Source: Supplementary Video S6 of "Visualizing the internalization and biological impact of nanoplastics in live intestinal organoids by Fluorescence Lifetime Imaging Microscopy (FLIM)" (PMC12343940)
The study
The authors grow small intestinal organoids from pig (jejunum) and mouse, expose them to fluorescent model nanoplastics, and use live lifetime imaging to follow particle uptake and test for effects on the epithelium, including on mitochondria.

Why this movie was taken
It is part of the work testing whether mitochondria can be tracked in live organoids with this set-up. The organoid (the pig line porgj2 was used for mitochondrial mobility) is stained with TMRM, a dye that labels polarised mitochondria. Colour gives TMRM fluorescence lifetime from 0 ns (dark blue) to 4 ns (red); shorter lifetime is read as higher membrane polarisation. Single confocal plane, one panel, one frame about every 2.59 s for about 2 min (clock in frame, 0 to 119.1 s). Scale bar 10 µm. Whether this organoid received nanoplastics, and whether its apical side faces in or out, is not stated.

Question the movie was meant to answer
What do the mitochondria in a live organoid do over about two minutes, in position, shape and TMRM lifetime?

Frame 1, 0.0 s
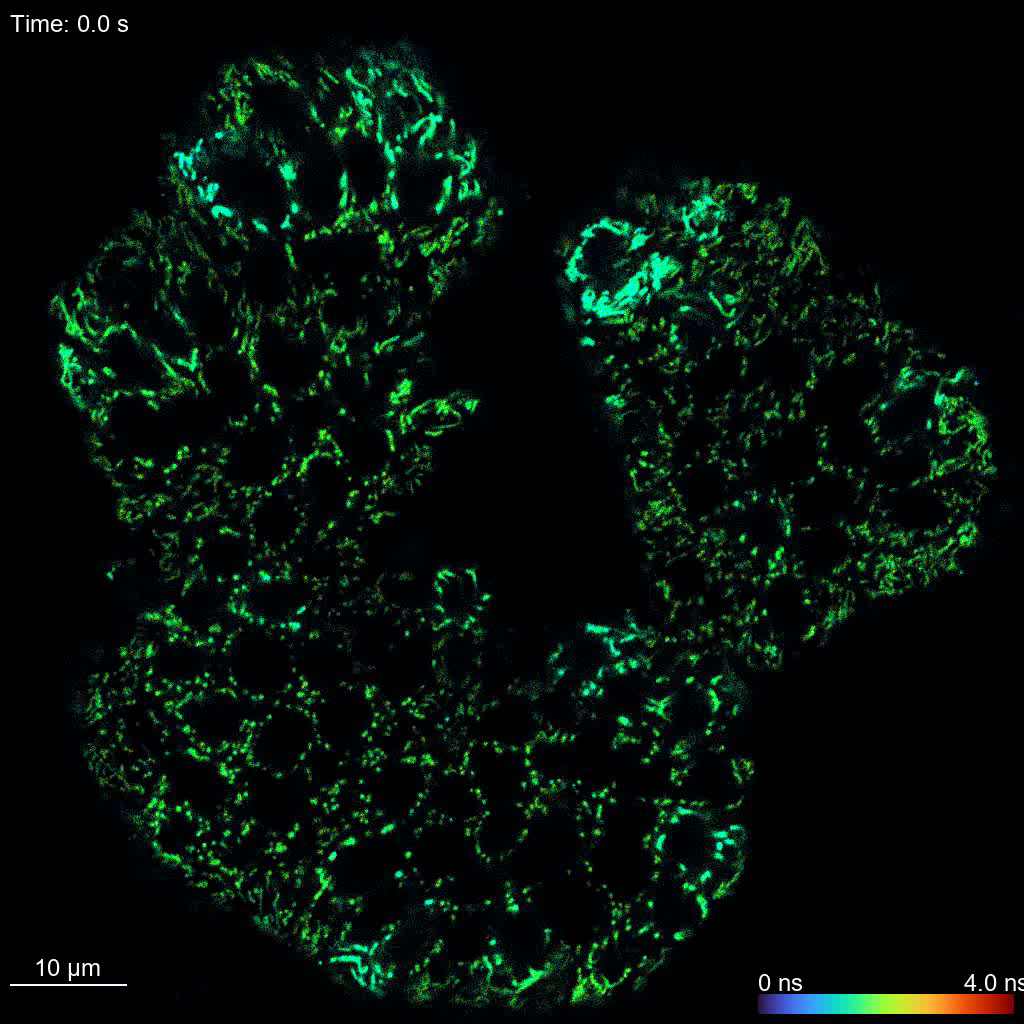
This small intestinal organoid, about 80 µm across, is a folded sheet of living epithelial cells, and TMRM shows only their mitochondria. TMRM is a cation drawn into the matrix by the negative potential that respiration maintains, so every labelled mitochondrion is holding charge. Nuclei are unstained; most of the rounded dark spaces ringed by mitochondria are probably nuclei, though mucus stores or lumen could account for some. In other cells, mitochondria travel on microtubules and continually fuse and divide, placing ATP supply and calcium buffering where needed. The movie tests whether such behaviour, and membrane potential, can be followed here.

At the start, the epithelium is well energised, with polarised mitochondria in all three lobes, but its cells are not uniform. Read against the lifetime scale, most mitochondria lie near 1.6 ns, whereas scattered cells, notably one at the tip of a lobe beside the central cleft and one in the upper lobe, carry brighter mitochondria near 1.35–1.4 ns. By the study's reading these are more polarised; TMRM lifetime falls as the dye becomes concentrated (PMC12700901), so they may be a different cell type or metabolic state, or simply cells that took up more dye. Filaments run along cell sides in the upper lobe and on the shoulder below it, while the interiors of the broad lobe and of much of the lobe across the cleft show mostly dots, either short mitochondria or filaments cut end-on by the single plane. Motion cannot yet be judged.

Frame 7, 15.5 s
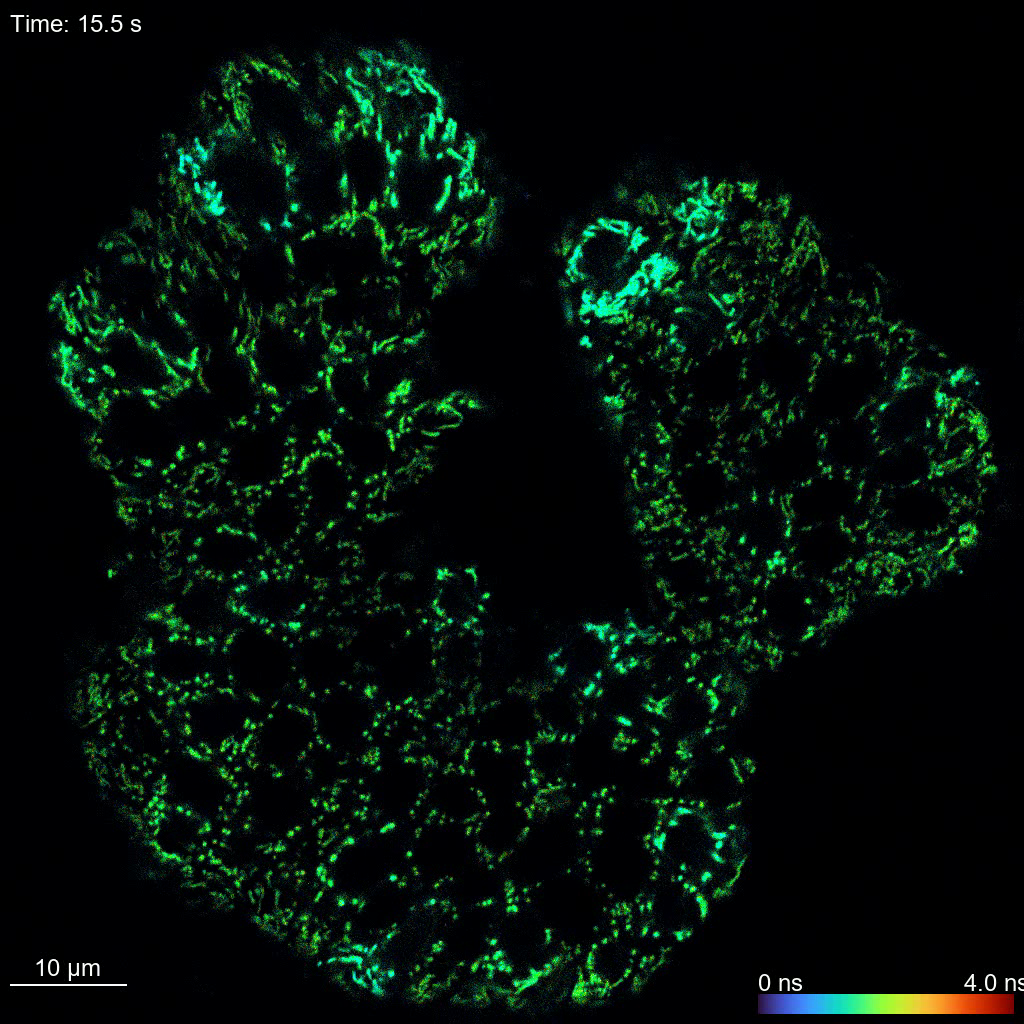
The mitochondria are shifting locally inside cells that otherwise hold their position. Over 15 s the nucleus-sized dark spaces and lobe outlines barely move, so drift of the whole organoid cannot explain these changes. In the upper lobe, the short-lifetime mitochondria flanking one large dark space draw into a tighter cluster by about 8 s and stay there, while a longer-lifetime strand on the opposite border, perhaps in the adjoining cell, fades from the plane. Just below, separate pieces come to form a more continuous arc over the neighbouring dark space. Displacements are about a micrometre or less, probably short microtubule-based steps plus cytoplasmic jostling. The arc could reflect end-to-end alignment or tilting into focus; one plane cannot establish fusion.

TMRM lifetime shows no clear trend, and the short-lifetime cell beside the cleft keeps its ring. Membrane potential therefore appears stable during this rearrangement, and the fading more likely reflects mitochondria leaving focus than depolarising. The broad lobe remains mostly punctate.

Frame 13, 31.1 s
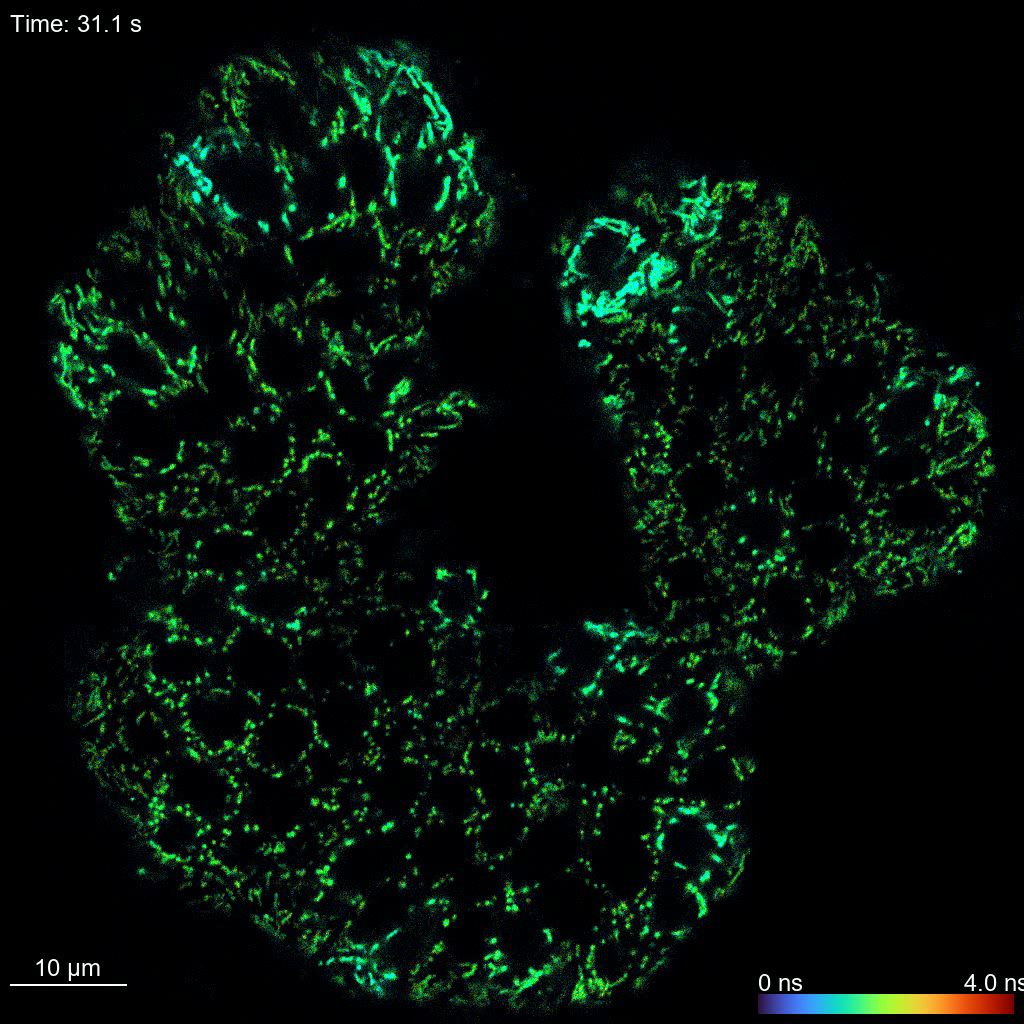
The mitochondria keep rearranging within stationary cells, and some of the earlier changes now reverse. In the upper lobe, the tight short-lifetime cluster loosens from about 20 s into a chain along the side of its dark space, and one of its filaments curls into a small ring. Fainter mitochondria appear over that space's upper edge, and the longer-lifetime strand on the opposite border, which had faded, lines up again. Its return with a similar lifetime supports movement through the focal plane over depolarisation. The neighbouring arc now has a gap near its apex, so its pieces had probably only aligned, although division of a briefly joined filament is possible.

At the outer edge of the same lobe, short rods give way to longer, smooth curved filaments, several micrometres long, wrapping a dark space. They may be aligning along cortical or perinuclear microtubules, joining, or simply tilting into the plane.

The short-lifetime cell beside the cleft keeps its ring, while a gap opens between its thick band of mitochondria and an adjoining short-lifetime mass. Lifetimes elsewhere show no clear trend, so mitochondrial position changes without any evident cost in polarisation.

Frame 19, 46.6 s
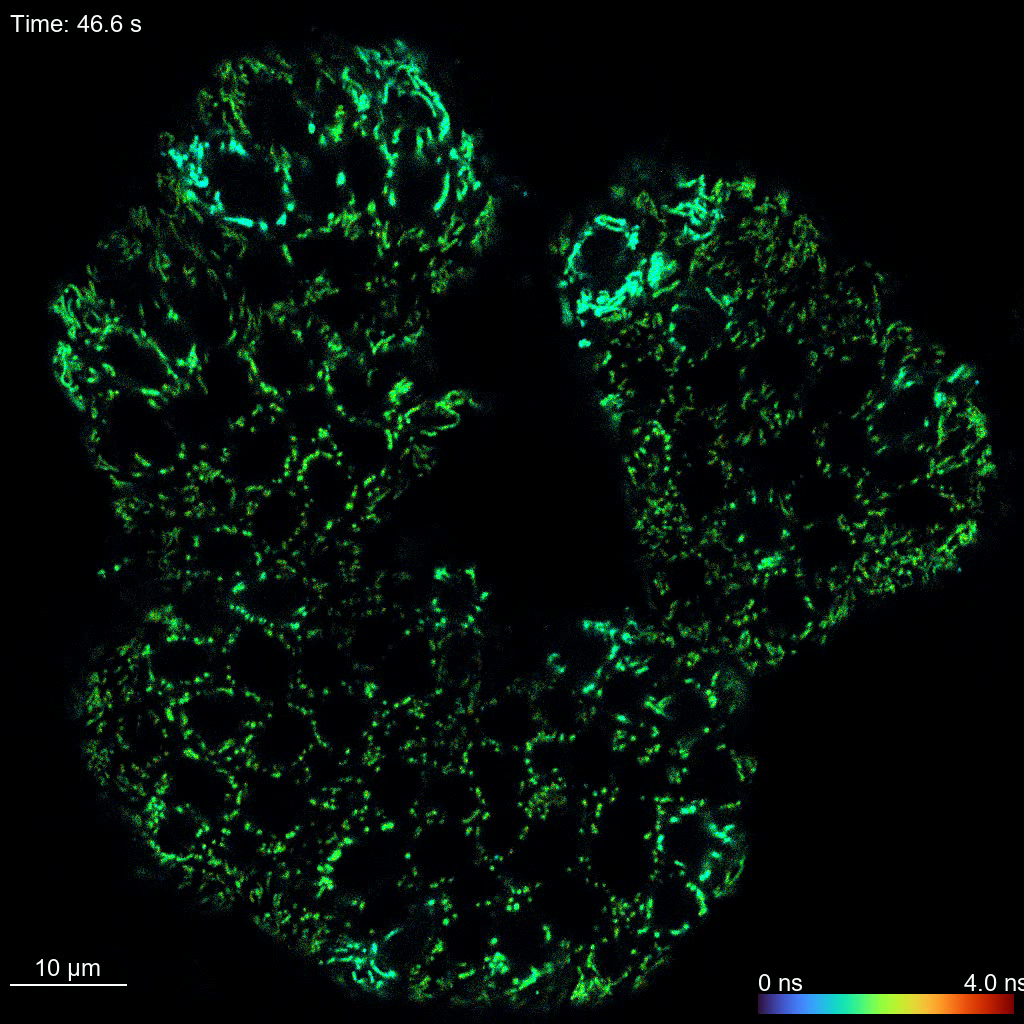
The upper-lobe cell with short-lifetime mitochondria is spreading them around its dark space, which itself stays put. Between about 34 and 39 s a short, blurred body on the inner edge gives way to a continuous curved filament about 4 µm long, whose leading tip advances about a micrometre by 44 s, roughly 0.1 µm/s. By then the filament has parted at its bend, leaving a straight rod of 2–3 µm and a shorter hooked piece beside the cluster, while mitochondria over the upper edge become clearer. The parting could be division, but a bend tilting out of the plane would look the same.

The result is a nearly complete perinuclear ring, if the space is a nucleus, resembling that of the cell beside the cleft. The new segments share the cluster's short lifetime, near 1.35 ns, so they probably belong to the same cell and slid along microtubules or tilted into the plane. The strand closing the far side reads near 1.47 ns and is more likely the adjoining cell's.

At the lobe's outer edge, the long curved filaments persist as roughly parallel strands, with less orderly pieces above them. On the neighbouring shoulder, some rods now look like hooks and loops, suggesting flexible mitochondria bending, though overlap could mimic this. Lifetimes elsewhere show no clear trend, so nothing suggests depolarisation.

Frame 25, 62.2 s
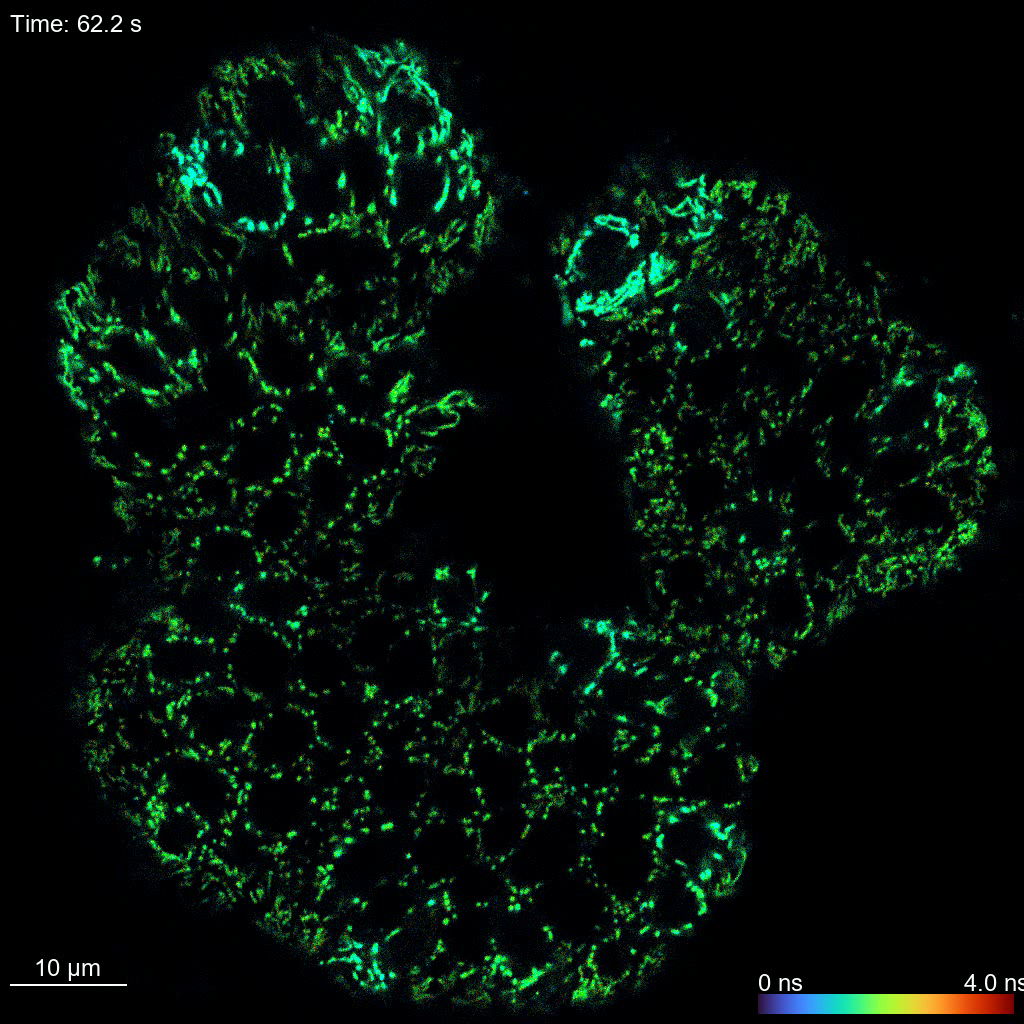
The upper-lobe cell keeps its mitochondria around the same dark space, but the inner-edge rod breaks up while the cluster reaches out again. The rod shortens from its trailing end to about 2 µm and holds until about 54 s, then gives way over the next several seconds to a row of short beads that meets the longer-lifetime strand on the opposite border. Meanwhile, the hooked piece left beside the cluster opens into two parallel rods that extend from it, still separated from the beads by a gap. The rod may have divided or developed constrictions, but it could also have tilted out of the plane as separate mitochondria slid in. The beads keep the short lifetime, so stress-type fragmentation with lost potential is unlikely.

At the lobe's outer edge, the parallel strands now form a branched arch over their dark space. On the shoulder, hooks and loops give way to straighter, side-by-side rods, as if flexible mitochondria were being pulled along cytoskeletal tracks.

The cell beside the cleft keeps its ring, the broad lobe stays punctate, and lifetimes show no clear trend: remodelling continues with polarisation apparently maintained.

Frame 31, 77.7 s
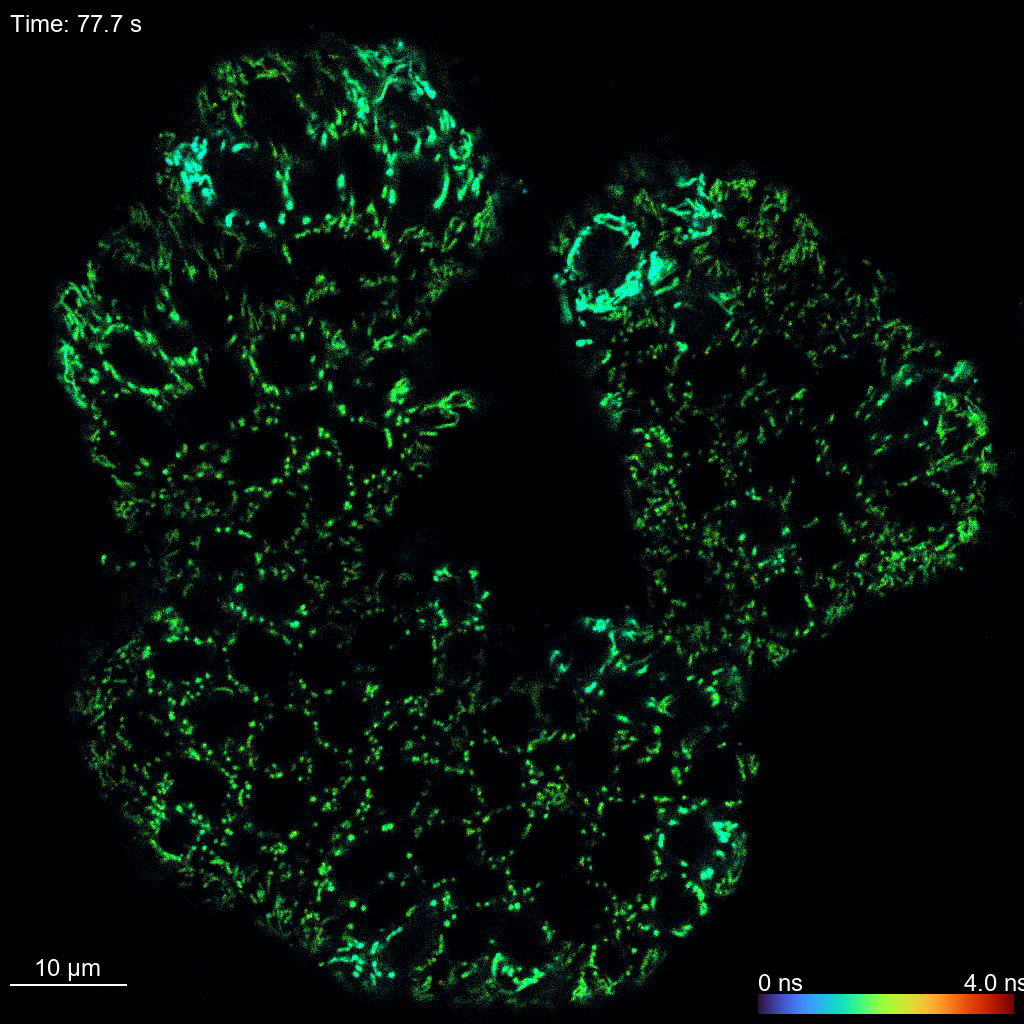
The mitochondria of the upper-lobe cell disperse along one edge of its dark space while regrouping at its side. The row of beads begins to open by about 67–70 s; one bead appears to shift roughly a micrometre toward the original cluster, others probably leave the plane, and the row ends as a few well-separated bodies. This spreading favours separate mitochondria over one constricted filament, although it does not show whether the earlier rod divided. The two rods reaching from the cluster shorten and fold back into it by about 70–73 s, perhaps through retraction along microtubules, bending or tilting.

On the shoulder, mitochondria line up into more continuous strands along both sides of an elongated dark space, while a small loop forms again at the outer margin, consistent with flexible filaments. The arch at the upper lobe's outer edge loses continuity.

Dark spaces barely move, the cell beside the cleft keeps its ring, and lifetimes show no clear trend. Clustering, spreading and reshaping therefore remain reversible and local, without evident loss of polarisation.

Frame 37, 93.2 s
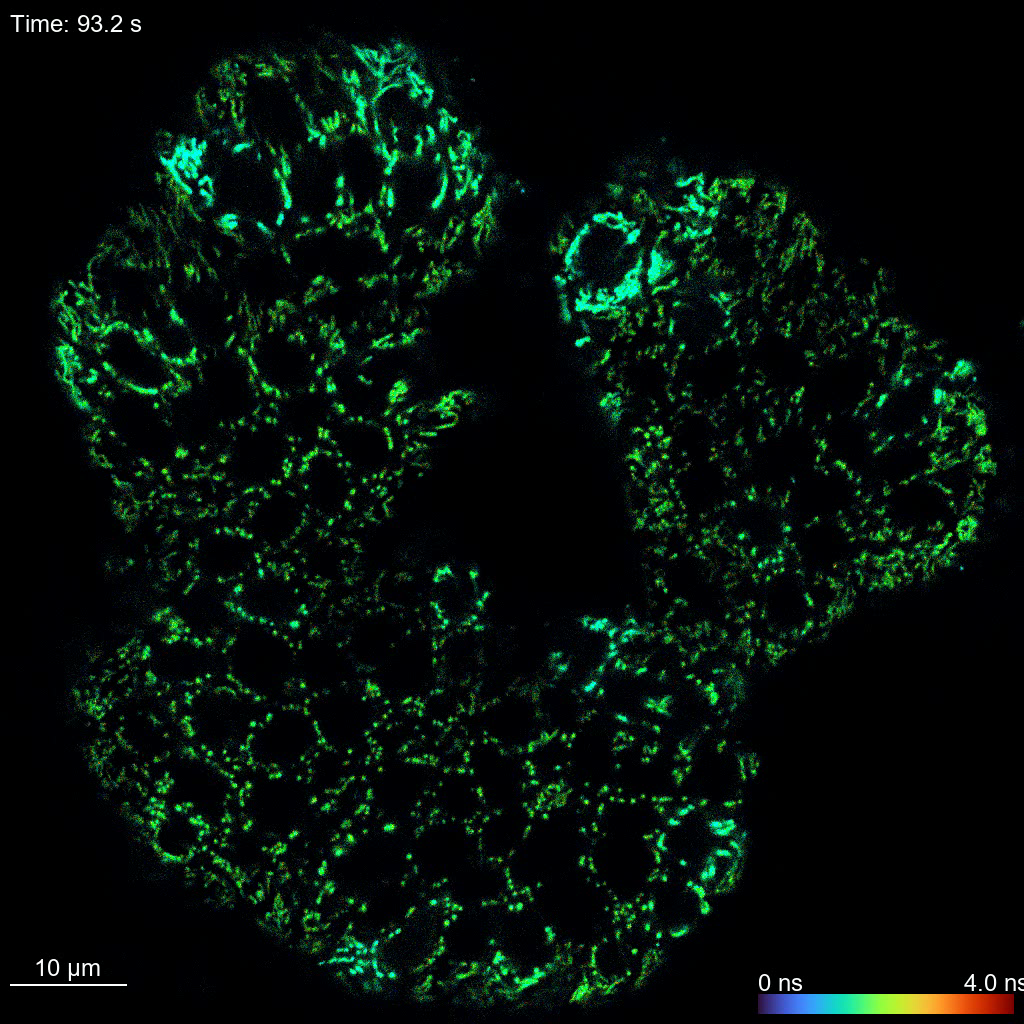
The upper-lobe cell's mitochondria regain elongated shapes and gather more tightly around the same dark space. Within the cluster, entwined filaments become distinct, and by about 90 s a straighter strand borders its outer side. Signal at the cluster's outer end is now about twice that at the start, although the total along that side has risen only about a fifth, so mitochondria have mainly concentrated there. At the inner edge, one of the separated bodies curls into a hook by about 85 s, then compacts into a small clump, while its neighbours become short rods.

On the border opposite the cluster, a knobbly strand becomes a smooth rod, about 4 µm including a forked end, by about 80–83 s and then persists. Its lifetime stays near 1.47 ns against about 1.35 ns in the cluster, as in cells farther along the lobe, so it probably belongs to the adjoining cell. Bending and sliding along microtubules, or tilting into the plane, could explain all this; fusion might contribute to the long rod but is not shown.

The branched arch at the lobe's outer edge becomes clear again, whereas the arc beneath this group of cells breaks into pieces, so neighbouring cells remodel independently. On the shoulder, strands still line the elongated dark space, and a thin filament now curves along the margin above.

Short lifetimes persist in the reshaped mitochondria, with no clear trend elsewhere, so elongation and bending again proceed without evident depolarisation.

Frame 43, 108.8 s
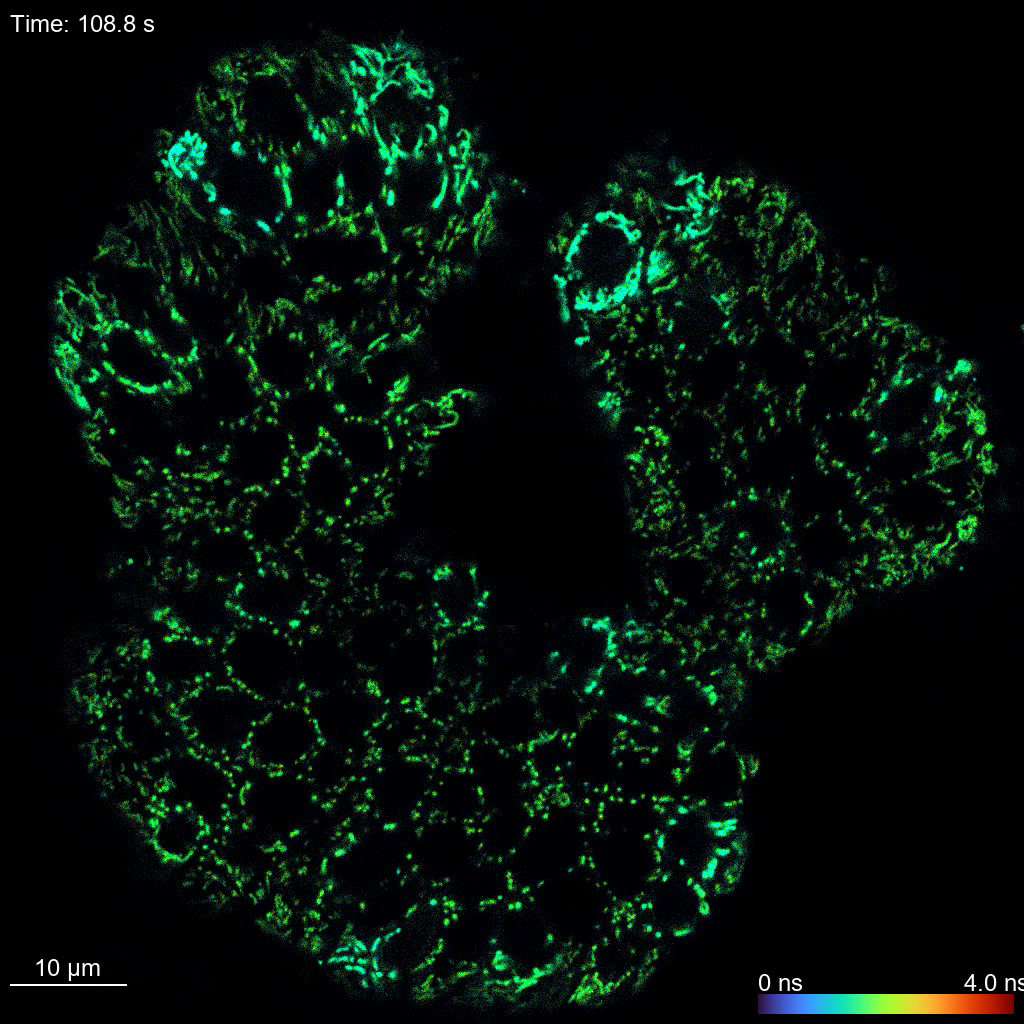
The short-lifetime upper-lobe cell compacts its main group of mitochondria while drawing out and then losing a side branch. At about 98–104 s, the loop beside the cluster stretches into a wavy filament trailing along the dark space. By 106–109 s only a short, separate body remains there, and the cluster has rounded into a compact rosette of curled filaments. Motors pulling along microtubules, relaxation of bent filaments, or tilting out of the plane could each explain this; division at the branch is possible but not shown. The small clump at the inner edge also changes, tapering at about 98–106 s into a faint thin tail toward the next body before shrinking to a compact body; the tail may be a narrow tubule or part of the mitochondrion slightly out of focus. The longer-lifetime rod on the opposite border largely holds its place, so rearrangement is uneven even between adjacent cells.

At the lobe's outer edge, curved mitochondria now appear along the lower side of the dark space beneath the arch, nearly completing a ring. On the shoulder, a small loop is again clear at the margin, while the strands lining the elongated space persist.

Short lifetimes are retained and no trend appears elsewhere, so polarisation still seems maintained.

